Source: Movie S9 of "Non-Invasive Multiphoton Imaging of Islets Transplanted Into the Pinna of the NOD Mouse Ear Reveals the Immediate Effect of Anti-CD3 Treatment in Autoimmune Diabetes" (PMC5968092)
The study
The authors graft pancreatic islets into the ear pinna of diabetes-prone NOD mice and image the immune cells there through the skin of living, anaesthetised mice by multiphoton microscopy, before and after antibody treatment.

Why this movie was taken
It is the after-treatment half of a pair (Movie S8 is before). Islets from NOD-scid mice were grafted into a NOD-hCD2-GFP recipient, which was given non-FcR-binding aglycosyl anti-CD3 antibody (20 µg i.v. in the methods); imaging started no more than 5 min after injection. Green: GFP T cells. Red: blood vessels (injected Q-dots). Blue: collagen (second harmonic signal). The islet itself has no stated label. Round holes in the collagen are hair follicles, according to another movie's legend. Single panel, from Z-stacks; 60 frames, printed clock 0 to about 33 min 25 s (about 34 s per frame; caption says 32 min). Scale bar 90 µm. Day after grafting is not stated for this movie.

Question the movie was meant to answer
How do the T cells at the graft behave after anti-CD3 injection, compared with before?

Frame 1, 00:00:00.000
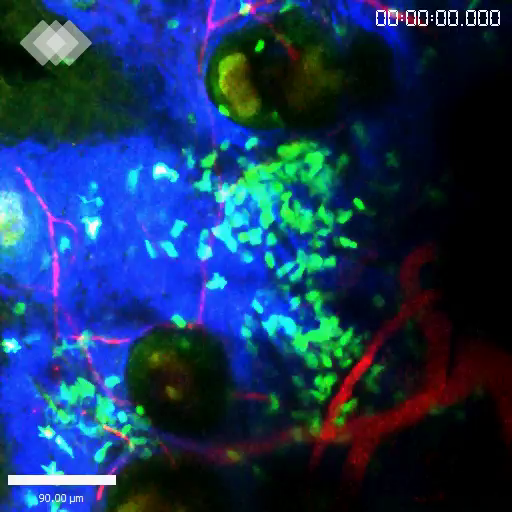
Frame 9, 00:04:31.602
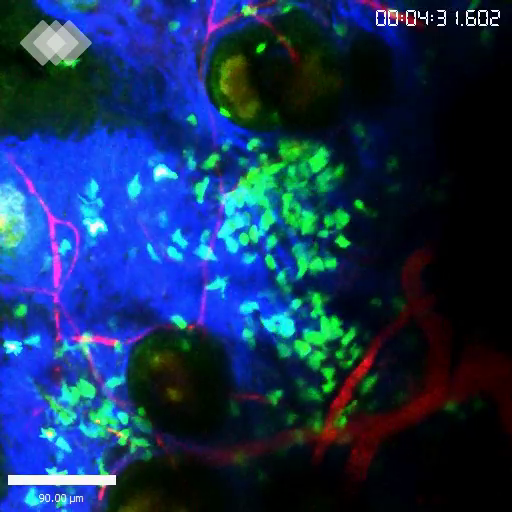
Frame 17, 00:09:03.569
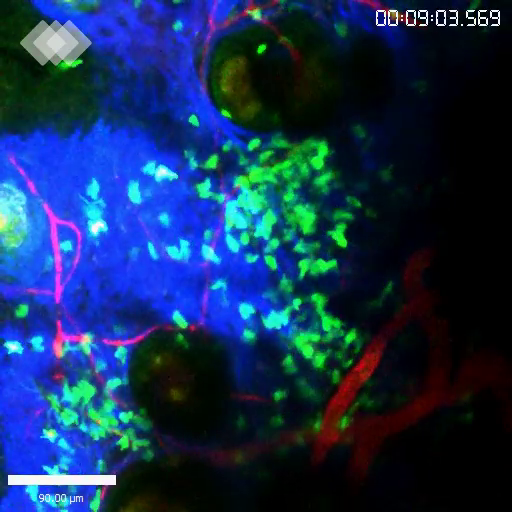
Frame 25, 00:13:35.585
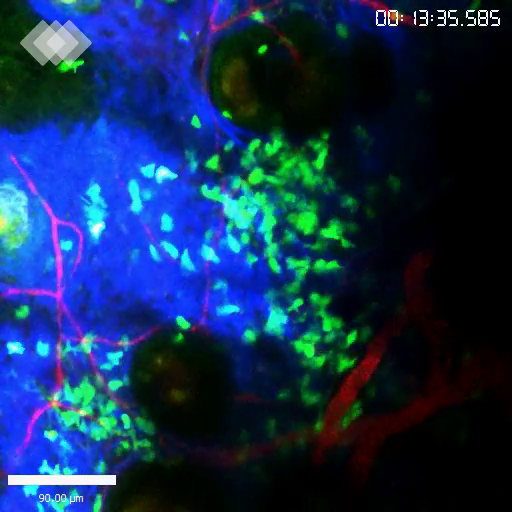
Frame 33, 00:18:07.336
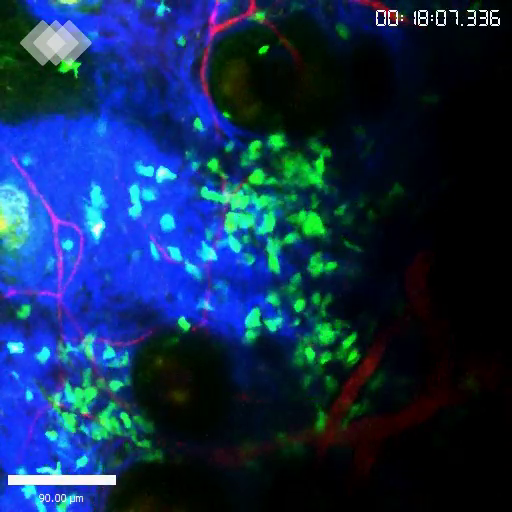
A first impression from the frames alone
T cells reshape and sometimes crawl after anti-CD3 instead of arresting. Frames: most T cells stay local but stretch, retract and change neighbours within minutes, and a few cross open collagen. The notes record near-stillness in the same field before injection (4.5-min median shift about 0.8 versus 2 µm; aggregate pattern correlation 0.96 versus 0.65). Established: strong receptor signalling usually slows T cells. Inference: a non-FcR-binding antibody may interrupt antigen-driven holding more than it delivers a stop signal. Temperature, perfusion or anaesthesia changes remain open because this is one graft.

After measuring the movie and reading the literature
T cells move more after anti-CD3, as published
After the anti-CD3 antibody, immune cells around this one grafted islet move and change shape more than before, but this is the main published result of the paper, and this before/after pair does not show why it happens.

The first reader saw that T cells around a grafted islet, almost still before a non-FcR-binding anti-CD3 antibody, reshape and sometimes crawl after it. For this one field that is correct: 164 of 277 tracks outside the hair follicles contain a 4.5-minute step above 4 µm after injection, against 6 of 102 before. Pooled median displacement is 1.58 against 0.60 µm, and changing the detection threshold keeps the difference. Most cells stay local.

Several measurements count against a clean comparison. Green is three times brighter after injection. Hair follicles, which should not move, also change: their texture decorrelates and 14 of 31 spots inside them shift by more than 4 µm, although some may be T cells at the rim. Depth change therefore inflates the effect, and the reader's pattern correlation most of all. Cells outside the follicles still move about twice as far as spots inside (2.44 against 1.26 µm), so it is not the whole story.

The baseline is unusual. Almost nothing moves in the before movie, and dye columns in its capillaries hardly shift for minutes. An untreated graft, Movie S2, moves more than this graft does after treatment (42% against 23% of steps above 4 µm), and the paper's own Figure 2C agrees, although that is another mouse and day. Poor perfusion or cooling could thus contribute. Local reflow is not the trigger: the capillaries stay stalled until about frame 21 of the after movie, while T cells are already moving and do not speed up afterwards. Temperature cannot be tested from pixels, and this pair has no isotype step.

In the other mouse, isotype antibody gave no rise: 1.42 µm before (20 tracks), 1.27 µm after (19 tracks), matching Figure 3D. I could not reproduce the anti-CD3 rise there, because drawn markers hide the cells.

The source paper reports the finding as its central claim, plots this very pair in Supplementary Figure 1, adds isotype and pancreas data, and gives the same reading, reversal of TCR-dependent arrest.

Seen: more movement after antibody, one field. Inferred, leaning on published controls: the antibody causes it. Untested: that it breaks antigen-driven contacts; work on blocking peptide-MHC in airways gives opposite signs in different experiments. Nothing biological is left as new; what remains is a technical caution about one replicate's baseline.

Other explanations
1. Change of tissue state (temperature, perfusion, anaesthesia) between S8 and S9: about 28% as main cause here, more as a contributor. FOR: S8 is nearly frozen (6 of 102 tracks with a step >4 µm), although bystander T cells should be present (inference); capillary dye columns stay put for minutes in S8; untreated S2 has 42% of steps >4 µm vs 23% in S9 and 0.2% in S8; untreated speeds in Fig 2C are higher too. AGAINST: S9 capillaries are also stalled until about frame 21, then flush, yet motility was already raised and did not rise afterwards; ear warmed to 37°C; isotype injection gave no rise in the other mouse. S2 is another mouse, imaged at day 10.
2. Depth, focus, gain or linking artefact: about 12% as main cause. FOR: follicle spots and texture move in S9 (14 of 31), green 3x brighter. AGAINST: cells outside follicles move about twice as far as follicle spots in the same movie (2.44 vs 1.26 µm); threshold scan keeps the difference; crawling is visible.
3. Antibody stimulating movement through TCR signalling instead of blocking recognition: cannot be separated from the best explanation here; inference only.

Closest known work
Nearest: PMC5968092 (source, opened): same movie, same finding, same interpretation; nothing biological is left as new.
PMC7444504 (opened, passages): antibody against specific peptide-MHC just before imaging lowered CD8 T cell speed in influenza-infected airways, whereas the group's earlier work saw a rise. Same idea, different target and tissue, opposite sign.
PMC6277866 (review, opened, passages): TCR stop signal and its reversal by CTLA-4 ligation; Ctla-4-/- T cells fail to arrest with anti-CD3.
PMC6365440 (opened, passages): intravital NOD islet T cell entry; no anti-CD3 passage returned.
PMC12892913 (search result only, not opened): anti-CD3 and islet T cells by sequencing.
Searches: checks.

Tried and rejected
Bulk XY drift: too small. Noise or threshold: rejected by threshold scan and noise-added frame, though that test used one frame and cannot mimic depth drift. Duplicate frames: none. Capillary reflow at S9 frame 21 as trigger: no step up in motility. Pattern decorrelation as a pure motility measure: rejected, follicle texture also decorrelates. Follicle spots as a static control: only partly valid (14 of 31 move in S9). Pattern correlation on S5-S7: unreliable and showed no rise; S5 and S6 sphere tracking worked, S7 gave none.

